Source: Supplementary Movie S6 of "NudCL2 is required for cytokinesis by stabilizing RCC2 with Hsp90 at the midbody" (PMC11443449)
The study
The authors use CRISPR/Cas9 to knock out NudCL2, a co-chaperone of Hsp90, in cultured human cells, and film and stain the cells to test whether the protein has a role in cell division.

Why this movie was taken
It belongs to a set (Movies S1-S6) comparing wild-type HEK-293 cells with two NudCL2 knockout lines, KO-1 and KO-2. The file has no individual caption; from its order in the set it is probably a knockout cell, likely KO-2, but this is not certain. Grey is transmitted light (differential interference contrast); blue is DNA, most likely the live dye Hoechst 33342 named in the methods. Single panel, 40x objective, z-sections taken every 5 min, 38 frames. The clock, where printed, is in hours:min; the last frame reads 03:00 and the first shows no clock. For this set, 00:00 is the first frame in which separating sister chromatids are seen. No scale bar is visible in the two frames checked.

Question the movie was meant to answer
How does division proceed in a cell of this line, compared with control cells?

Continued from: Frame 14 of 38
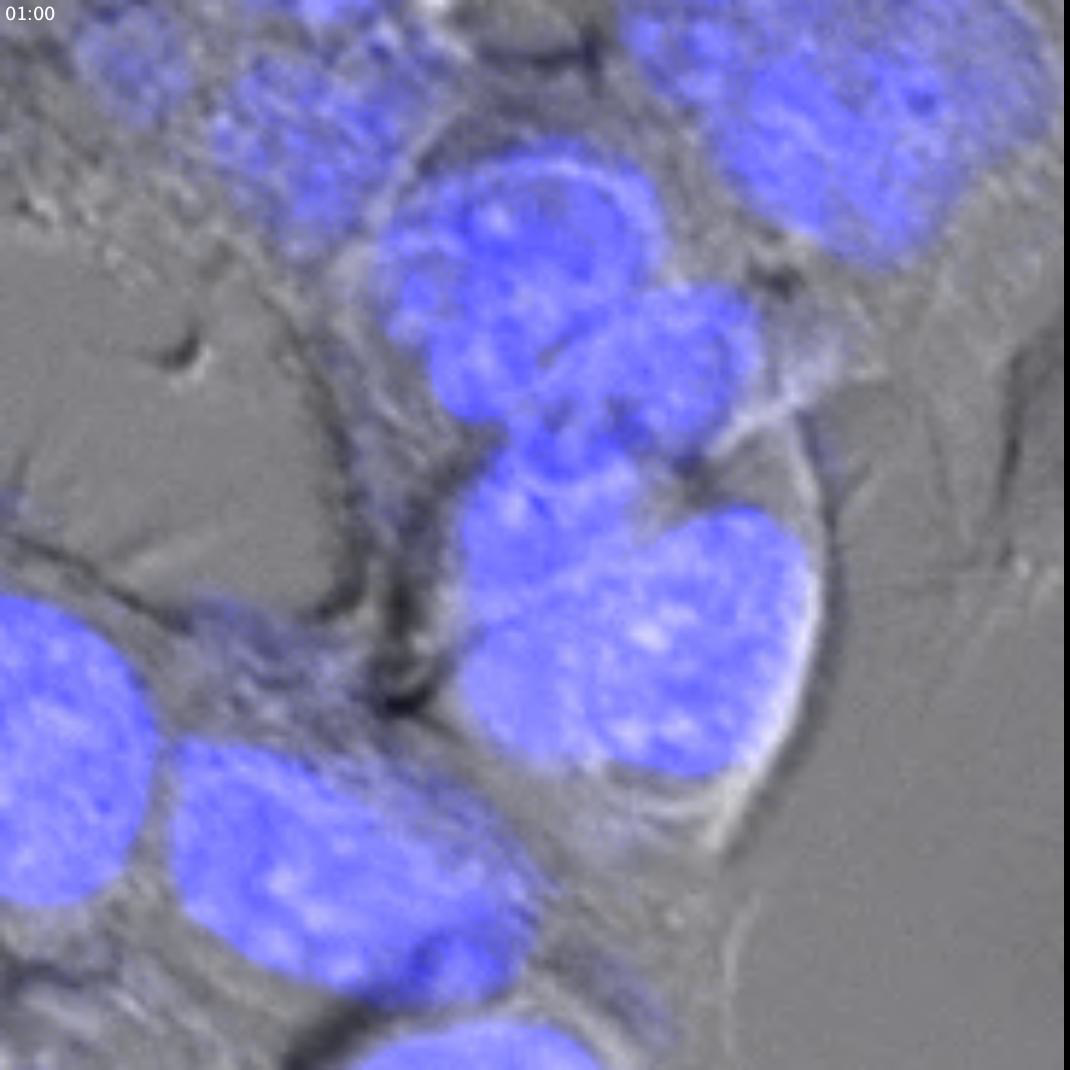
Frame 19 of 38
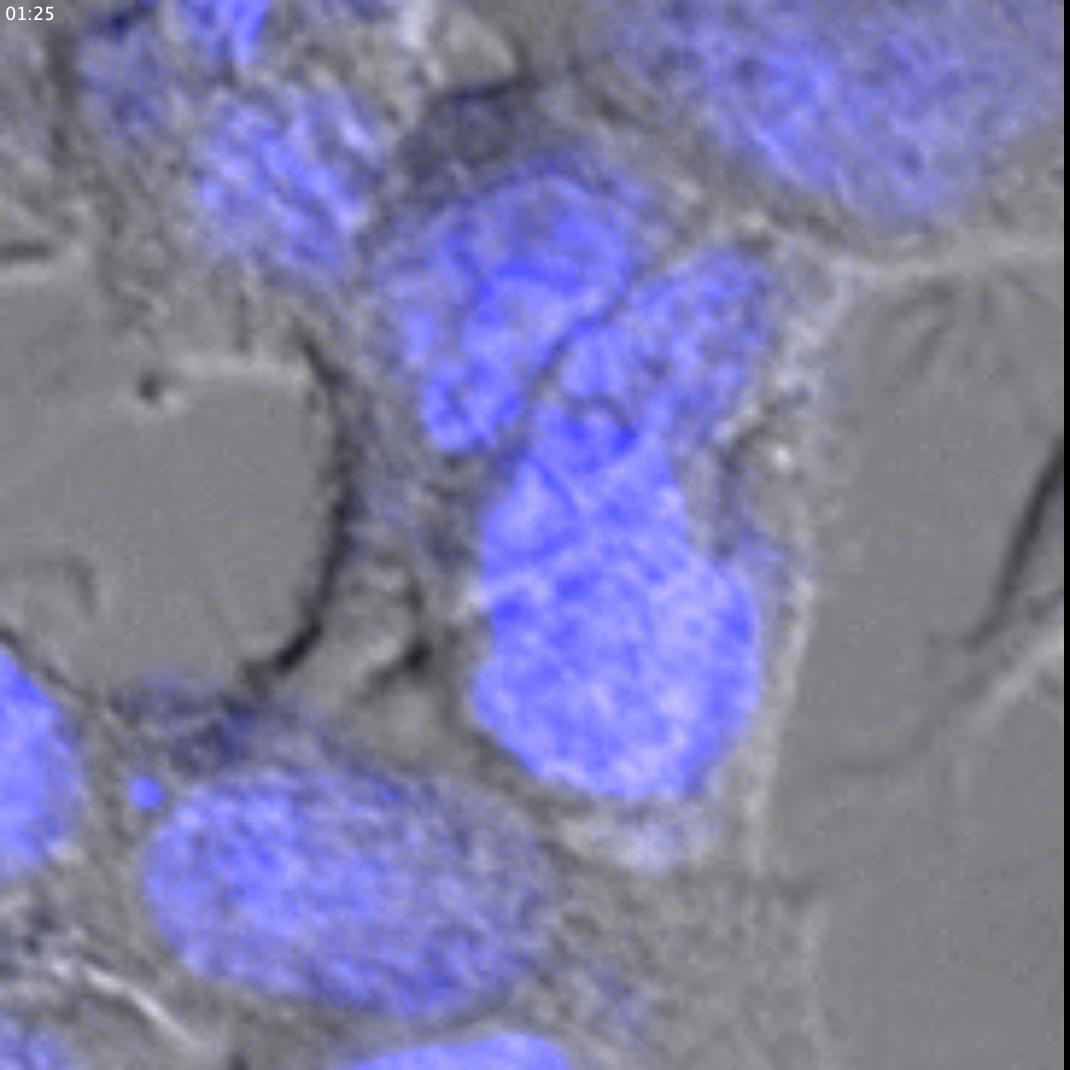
The two daughter nuclei slide over each other. At 01:00 to 01:05 a deep notch separated them on the right; it becomes shallower by 01:10, and by 01:25 the rounder nucleus lies over the longer one, leaving a single peanut-like outline with a small upper lobe. Nuclei free to shift this closely fit a shared cytoplasm, although overlapping flat cells would look similar. A fine line still crosses between lobe and main mass and continues into a straight dark edge at the left gap, so it may be a cell border or a neighbour's edge. It cannot be identified as a bridge.

The surrounding group keeps flattening. Its steep, curved outer margin becomes lower and straighter, probably through renewed adhesion and actin-driven spreading. A sharp cleft separates the two interphase nuclei above, which are distinct nuclei pressed together.

A lower-left interphase neighbour changes too. At 01:00 its nucleus has a corner; by 01:10 this is a small bud, and by 01:25 a compact Hoechst-positive body lies beside a rounder nucleus. The nucleus may have pinched off chromatin, or an existing micronucleus may have emerged from under its rim as the nucleus turned or focus changed. Either way it did not come from the division followed here, and one such body cannot be blamed on NudCL2 loss.

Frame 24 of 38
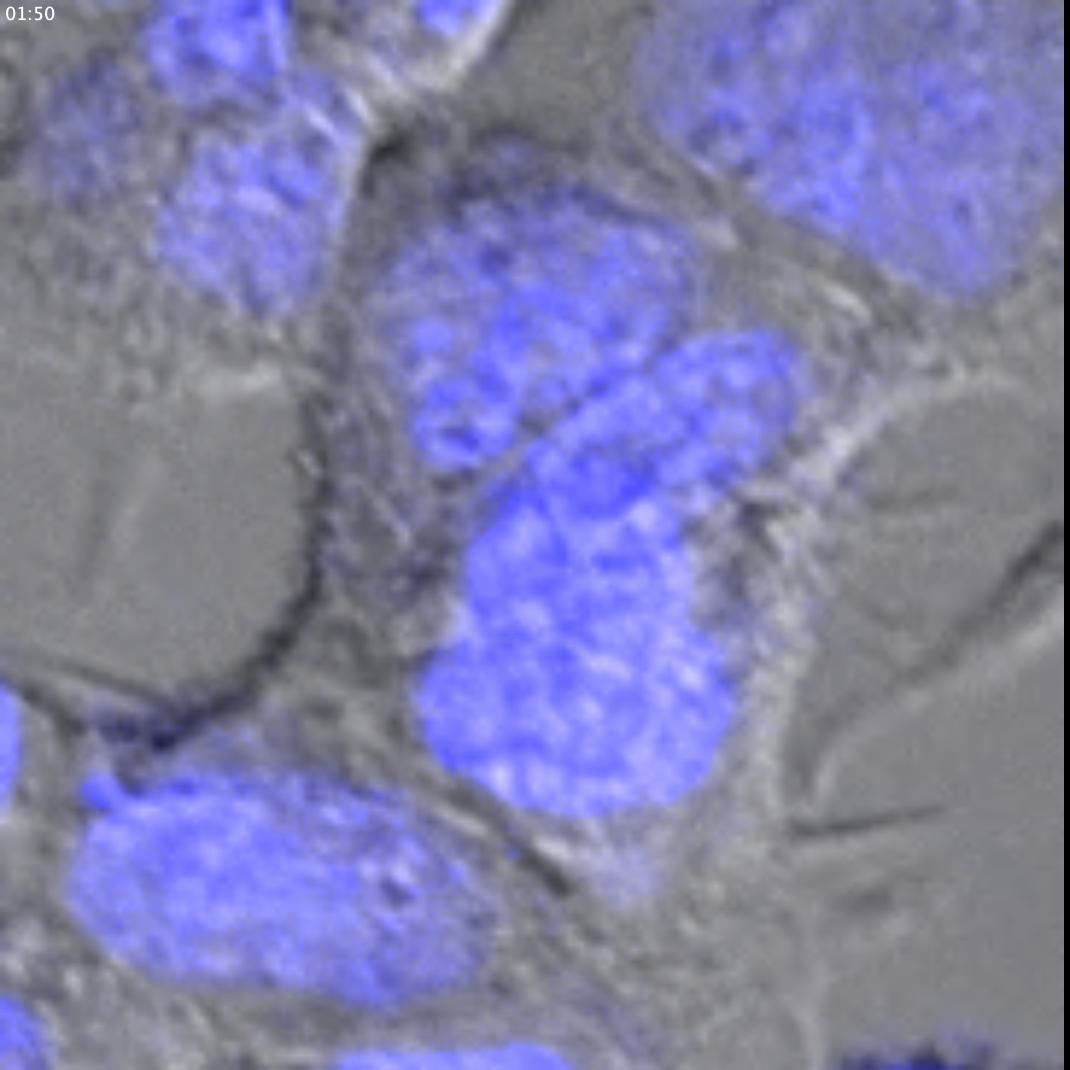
The daughters' two nuclei stay stacked as one mass and do not move apart, so nothing here looks like two cells separating. The waist between the smaller upper part and the broader lower part becomes clearer, as expected where two overlapping nuclei are offset, though a lobed single nucleus would look alike. The narrow interphase nucleus above overlaps the mass with denser signal, as stacked nuclei would, and the cleft between it and the round upper nucleus blurs at 01:35 but returns.

The lower-left neighbour's nucleus and its small chromatin body now look linked again, which weakens the earlier suggestion that it had pinched off. The body stays separate through 01:35, but from 01:40 it sits as a bud on the nuclear rim, and a second, fainter bump shows nearby at 01:40 and 01:45. A persistent nuclear bleb on a thin neck, or a micronucleus resting against the rim, would explain this; the Hoechst signal sharpens at the same step, so a focus change could expose or hide such a link.

The cells also close the small gap beside the budded neighbour, leaving a smooth concave margin, probably through actin-driven spreading and adhesion. No midbody is identifiable.

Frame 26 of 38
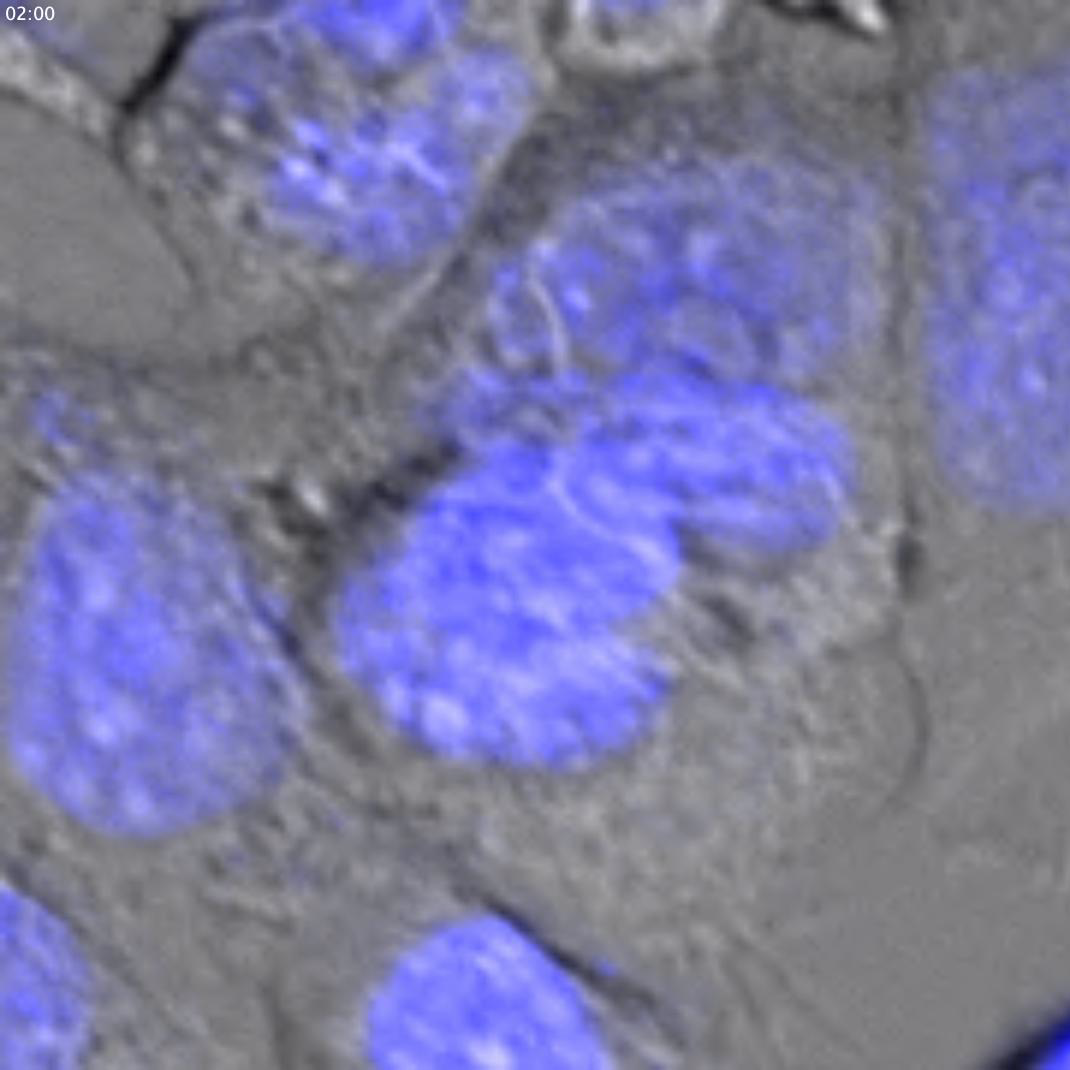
The daughters' paired nuclei still lie together under the narrow and round interphase nuclei, but this frame cannot be a five-minute continuation. At 01:55 almost nothing had moved; in the frame marked 02:00 every nucleus and margin has been rearranged. The open space to the left is filled, cytoplasm fans out widely below the pair, and the neighbour's chromatin bud is not recognisable. Cells rarely spread this far in five minutes. An interruption in imaging or a frame placed out of order is more likely than a burst of movement, so I draw no rate from it.

The frame does show what arrangement these cells can reach. The pair has a deep bay on its right, leaving two lobes. That suits two nuclei lying partly over each other, or one being indented from the cytoplasm. No clear border runs between the lobes, which supports a binucleate cell without proving it.

Fine curved lines cross the round upper nucleus and the pair. The upper one belongs to an interphase neighbour, so its line is more likely a membrane or envelope fold than this division's bridge. No midbody is visible.

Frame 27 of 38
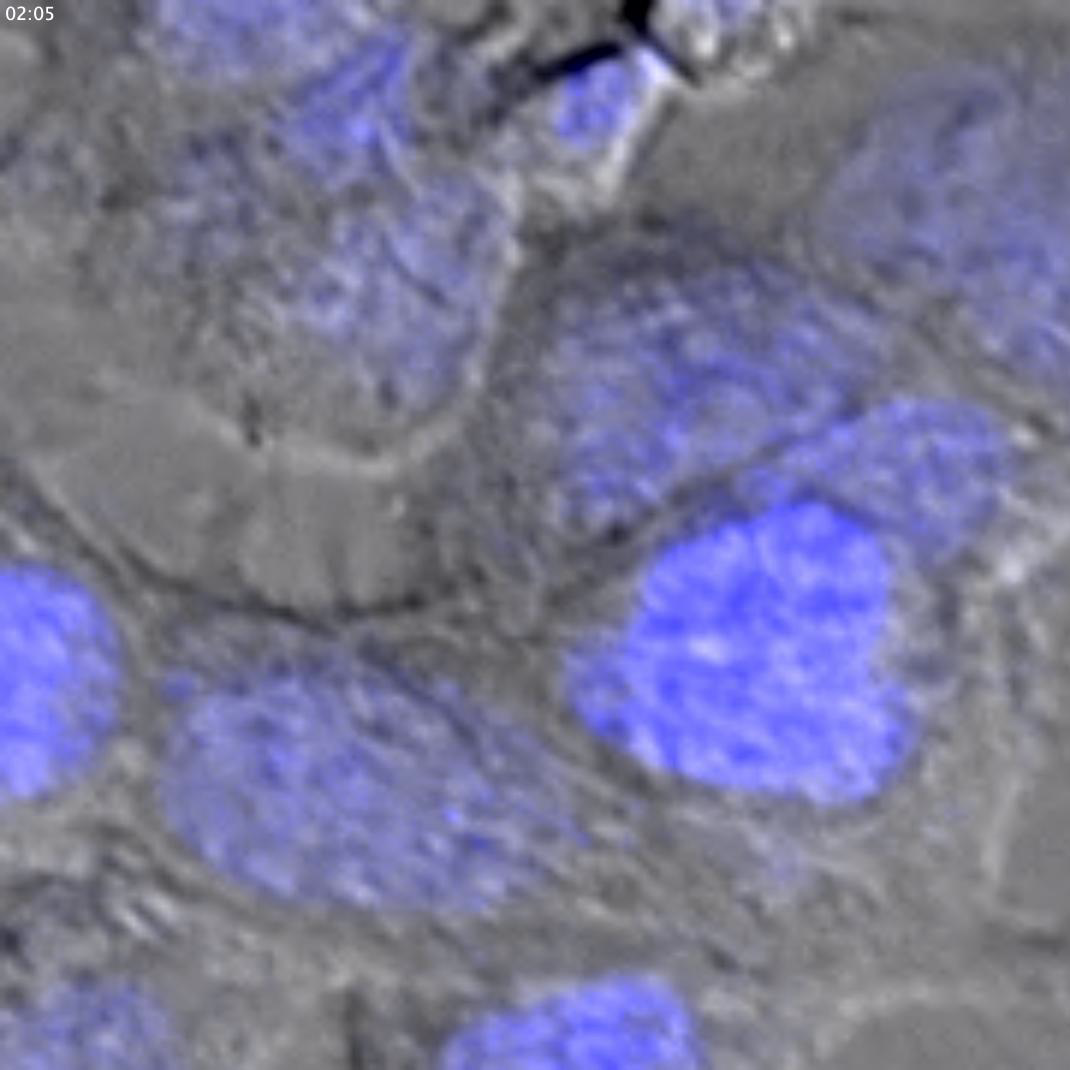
The cells are back in nearly their 01:55 arrangement. The open gap at the left, the outer margin, the order of nuclei and the small chromatin body beside the lower-left neighbour have all returned. Cells would not spread, fill the gap and reverse it within ten minutes, so the frame marked 02:00 is probably out of sequence. The broad spreading and deep right-hand bay seen there should not be placed at this time.

Compared with 01:55, the group is displaced within the field, and focus and display have changed, so small differences in nuclear shape mean little. The daughters' pair stains much more strongly than the narrow and round nuclei above it. Two overlapping nuclei would do this, although depth or compaction could contribute, and no condensed chromosomes are visible. A narrow dark border separates the round upper nucleus from the others, probably marking apposed cell edges of the interphase neighbours.

The pair still appears as one continuous mass with a slight lobe on its left. No border between two daughter cells and no midbody can be made out.

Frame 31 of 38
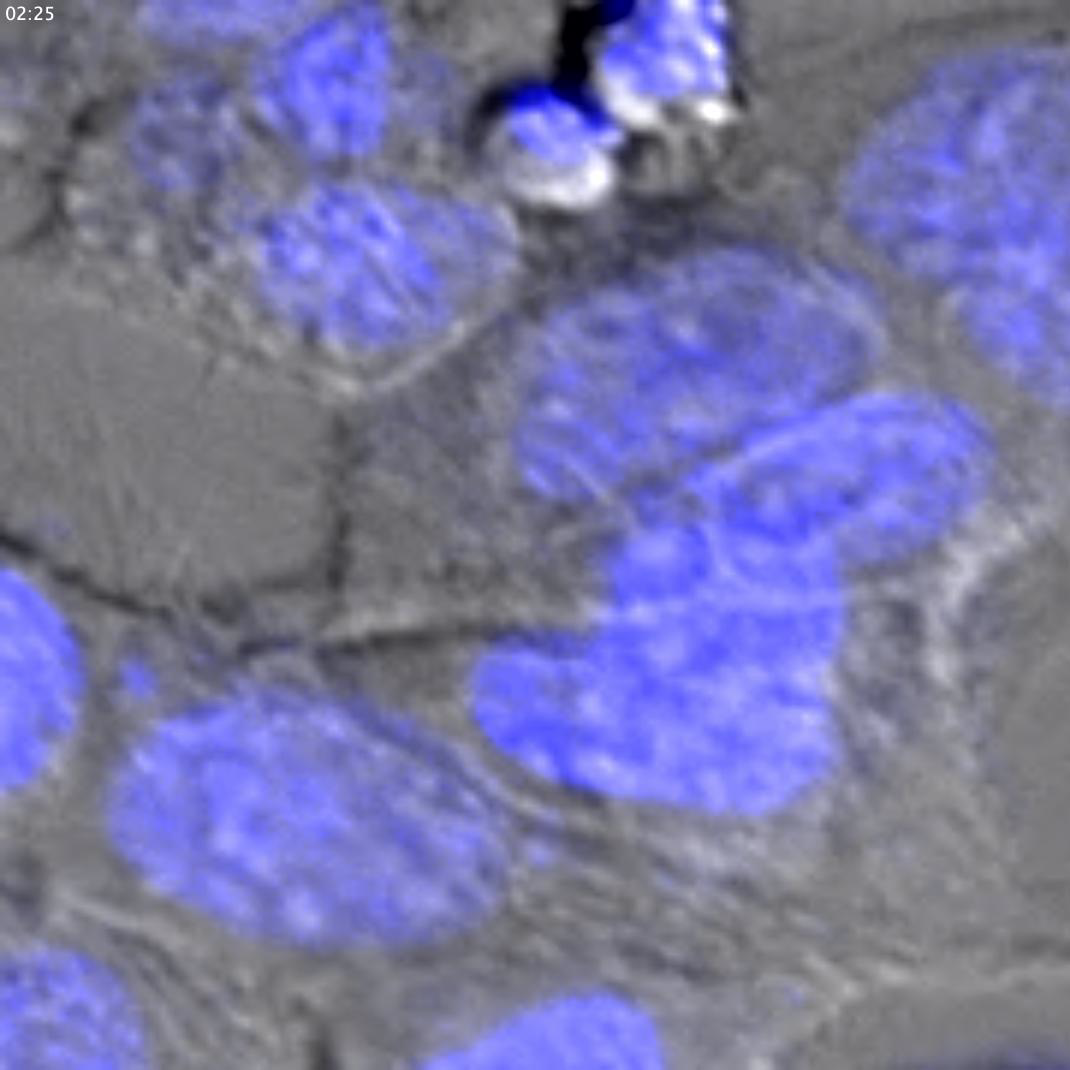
The daughters' paired nuclei hold one stable arrangement. Their left notch and side lobe appear with a general sharpening of Hoechst at 02:10 and persist to 02:25, so their weaker look at 02:05 was probably a focus effect. From 02:10 a straight line runs in from the left gap, through the notch and across the mass toward the free margin. It may be the edge or process of a neighbouring cell lying over or under the nuclei, or a border between two daughter cells. The Hoechst signal continues across it. A bridge seems less likely for so long a line, but no marker excludes it. One binucleate cell therefore remains probable rather than proven.

The lower-left neighbour's compact chromatin body moves slightly clear of its nucleus by 02:25. If it is the same body as before, this favours a micronucleus over a bleb, though a thin link could remain.

The upper-left cells draw back their margin, while a strand crossing the adjacent gap disappears, probably through local retraction. Small, refractile Hoechst-positive bodies beside the group become rounder, suggesting cell death.

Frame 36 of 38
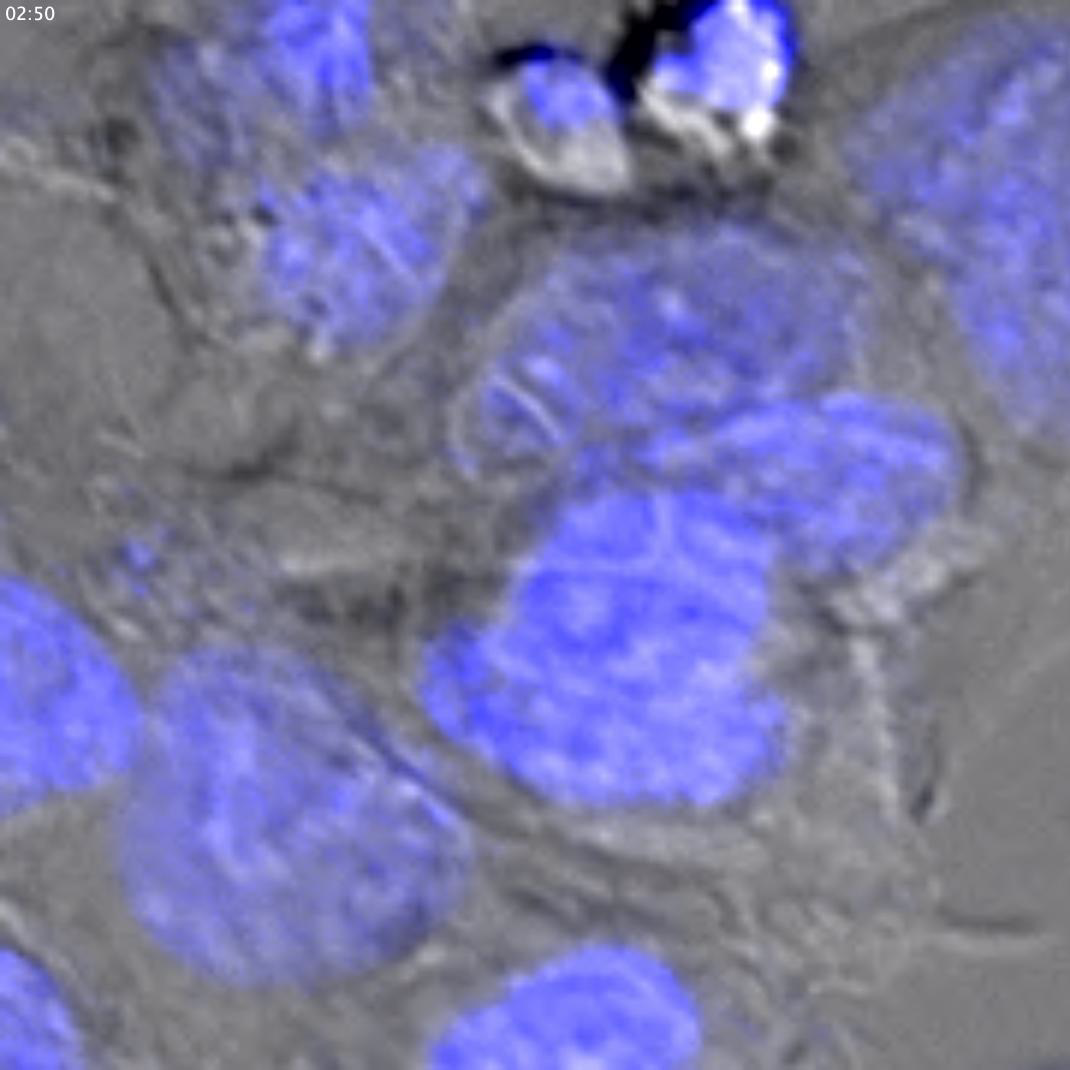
The daughters' paired nuclei are being reshaped while the cells around them close the open space to their left. The edges of that space were nearly still at 02:30, then converge from 02:35 to 02:45, and by 02:50 textured cytoplasm fills most of it. Actin-driven protrusion probably does this, reversing the earlier local retraction.

As the gap closes, the straight dark edge leading to the pair's left notch breaks up, yet the side lobe persists and a fine line still crosses the mass. That visible edge alone therefore does not hold the indentation. From about 02:40 a hollow appears on the opposite side, facing the cytoplasm. The two nuclei may be shifting against each other, or cytoskeleton gathered there may be pressing in. The pair remains together with no resolved border between two daughters, which continues to favour a binucleate cell.

The lower-left neighbour's nucleus becomes rounder and fainter, through turning, flattening or focus. Its small chromatin body now lies well clear in granular cytoplasm, further favouring a micronucleus over a bleb.

Short parallel lines on the round upper nucleus look like envelope folds. That nucleus belongs to an interphase neighbour, so they are unlikely to mark this division's bridge.

